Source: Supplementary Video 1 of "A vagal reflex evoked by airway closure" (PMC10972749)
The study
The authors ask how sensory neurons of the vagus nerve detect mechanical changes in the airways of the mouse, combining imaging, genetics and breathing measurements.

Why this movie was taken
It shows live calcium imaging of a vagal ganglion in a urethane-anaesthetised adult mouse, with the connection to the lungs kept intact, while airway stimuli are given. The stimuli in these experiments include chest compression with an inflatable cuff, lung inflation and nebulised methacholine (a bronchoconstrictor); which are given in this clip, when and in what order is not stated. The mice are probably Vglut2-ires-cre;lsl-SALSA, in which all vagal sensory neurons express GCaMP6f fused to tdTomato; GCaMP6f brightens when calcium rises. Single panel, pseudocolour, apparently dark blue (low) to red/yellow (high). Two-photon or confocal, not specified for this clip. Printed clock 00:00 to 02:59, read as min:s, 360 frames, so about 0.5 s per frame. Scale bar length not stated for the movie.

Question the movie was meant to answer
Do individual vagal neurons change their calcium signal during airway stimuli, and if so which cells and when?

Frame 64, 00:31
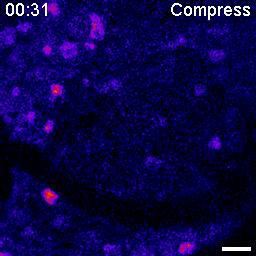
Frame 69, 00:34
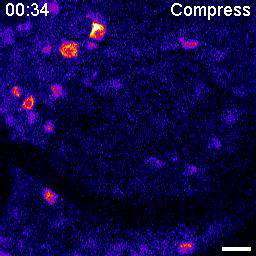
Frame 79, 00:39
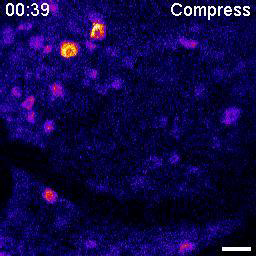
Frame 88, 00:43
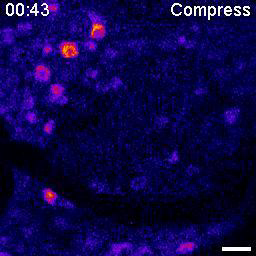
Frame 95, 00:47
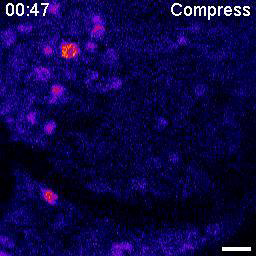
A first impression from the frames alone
Compression and inflation recruit almost separate sets of neurons in different parts of the field. Frames: at 00:34-00:43 the strongest cells are four somata in the dense group. At 01:54-02:03 these are near baseline, while a different soma at the group's margin and several sparse-region somata are bright. Known: vagal afferents include separate inflation- and deflation-sensitive classes. Inference: the neurons may encode the direction of lung volume change rather than stretch in general, and their somata may be partly clustered. Some sparse-region cells also answer compression, so the spatial split is incomplete and rests on one plane and one trial of each stimulus.

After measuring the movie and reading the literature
Squeezing and inflating lungs excite mostly different neurons
In one clip of a live mouse nerve ganglion, 27 of 33 responding spots favoured either chest squeezing or lung inflation, as the authors themselves report, but the two kinds were not measurably sorted into different parts of the view.

What cannot be tested comes first: this clip has one compression and one inflation in fixed order, one plane, and only display colours. Swapped order, graded strength and tdTomato correction are unavailable, and the other movie shows behaviour.

The vagus nerve carries airway signals to the brain. The first reader saw nearly separate cells answering chest compression and lung inflation, lying in different parts of the field.

The first half largely holds. Of 33 responding regions, 16 favoured compression, 11 inflation and 6 answered both, so 27 of 33 were selective. The strongest were sharply so: 176 against 3 levels for one compression cell, 149 against -1 for one inflation cell. Drift was below 0.6 pixel and saturation was negligible. Unstimulated windows produced 2-4 false regions, so some weak responders are uncertain. My first list gave 18 of 19; it had missed weaker and dual regions.

The second half does not hold as stated. Six of 16 compression cells and 2 of 11 inflation cells lie in the dense area (p=0.40). Shuffled labels match the real layout (p=0.44 to 0.99). The most favourable result is among 15 strong cells, where 73% of nearest neighbours share a class (p=0.085). An imposed left-right split is detected, but power drops to 45% when a quarter of labels are flipped. A strong map is therefore unlikely in this field and weak grouping remains possible.

One bright dense cell, at (40,69), was misjudged. It rises late in compression, at inflation onset and at unlabelled frame 313, yet Fig. 2e shows it red. Four compression cells also rise near frames 132-136 without a label; no breathing trace exists to explain this.

The best explanation is mostly separate closure and stretch receptors, plus a smaller dual group. Only the responses are seen here; receptor identity and mechanism come from the paper. It reports 91 compression-only, 64 inflation-only and 29 dual neurons of 1,303 in seven mice, repeats the classes over two trials, and shows that removing PVALB neurons spares the inflation reflex. The wider idea that the cells encode direction of volume change predicts suppression of inflation cells by compression. That appears in 2 of 8 cells, both already falling, and the authors say they looked for it and mainly saw increases.

Fig. 2e displays this same field. No statement about soma position was found in the paper. Published work describes organ-specific vagal neurons as intermingled, with cell-type neighbourhoods in one atlas. The main finding is real and already in the source; its spatial part is unsupported, and little is left as new.

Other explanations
1) The cells encode direction of volume change in general. For: two inflation cells fall below trend during compression, (217,56) by 9.6 and (148,52) by 4.1 levels, outside three null windows (0 to +1.8). Against: only 2 of the 8 measured, both already falling beforehand; 6 of 33 regions answer both; compression also changes chest load. The rebuttal says suppression of stretch neurons was asked about and increased activity dominated. About 20% as a full account.
2) Order, fatigue or unequal strength. For: single fixed order here. Against: 11 regions answer mainly the second stimulus, and Extended Data Fig. 2b repeats classes over two trials, though in the same order. 5%.
3) Movement or focus. For: about 0.5 px shift in compression. Against: steadily bright cells do not step together and cell time courses differ. 2%.
4) Real clustering of cell bodies. For: 73% same-class neighbours among 15 strong cells, p=0.085; distinct neighbourhoods reported by cell type. Against: whole-list tests p=0.44-0.99; organ-level salt-and-pepper reports. 15%.
5) Some apparent compression responses are chance spontaneous firing. For: events outside labels in several cells. Likely for a few weak regions, unlikely for the whole set given 2-4 false regions per null window.

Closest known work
Nearest: PMC10972749 (source, opened): same field, stimuli and conclusion on response sets. What is left as new is only a null position test on one field, which is weak. PMC8967724 (opened by passages): neurons from different organs are salt-and-pepper with no viscerotopic map; includes lung inflation imaging, no statement on compression versus inflation position in the passages read. PMC9452305 (opened by passages): states that organ-specific vagal neurons are intermingled and order arises in the brainstem. PMC13385471 (opened by passages): intermingled populations with distinct cellular neighbourhoods by cell type, not by airway stimulus.

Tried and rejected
Spatial split: whole-list and strong-only shuffles, negative, with a positive control and graded power. First 19-cell count: replaced because it missed weaker and dual regions. General suppression of inflation cells: 2 of 8, on falling baselines. Drift, saturation, duplicates: rejected. The peak at (209,20) in a check is the printed label. Matching (40,69) to a row of Fig. 2b: a similar row exists, but the spacing of stimuli there looks different from the clip, so not claimed. Exclusion of small and edge regions was my choice after seeing the list.

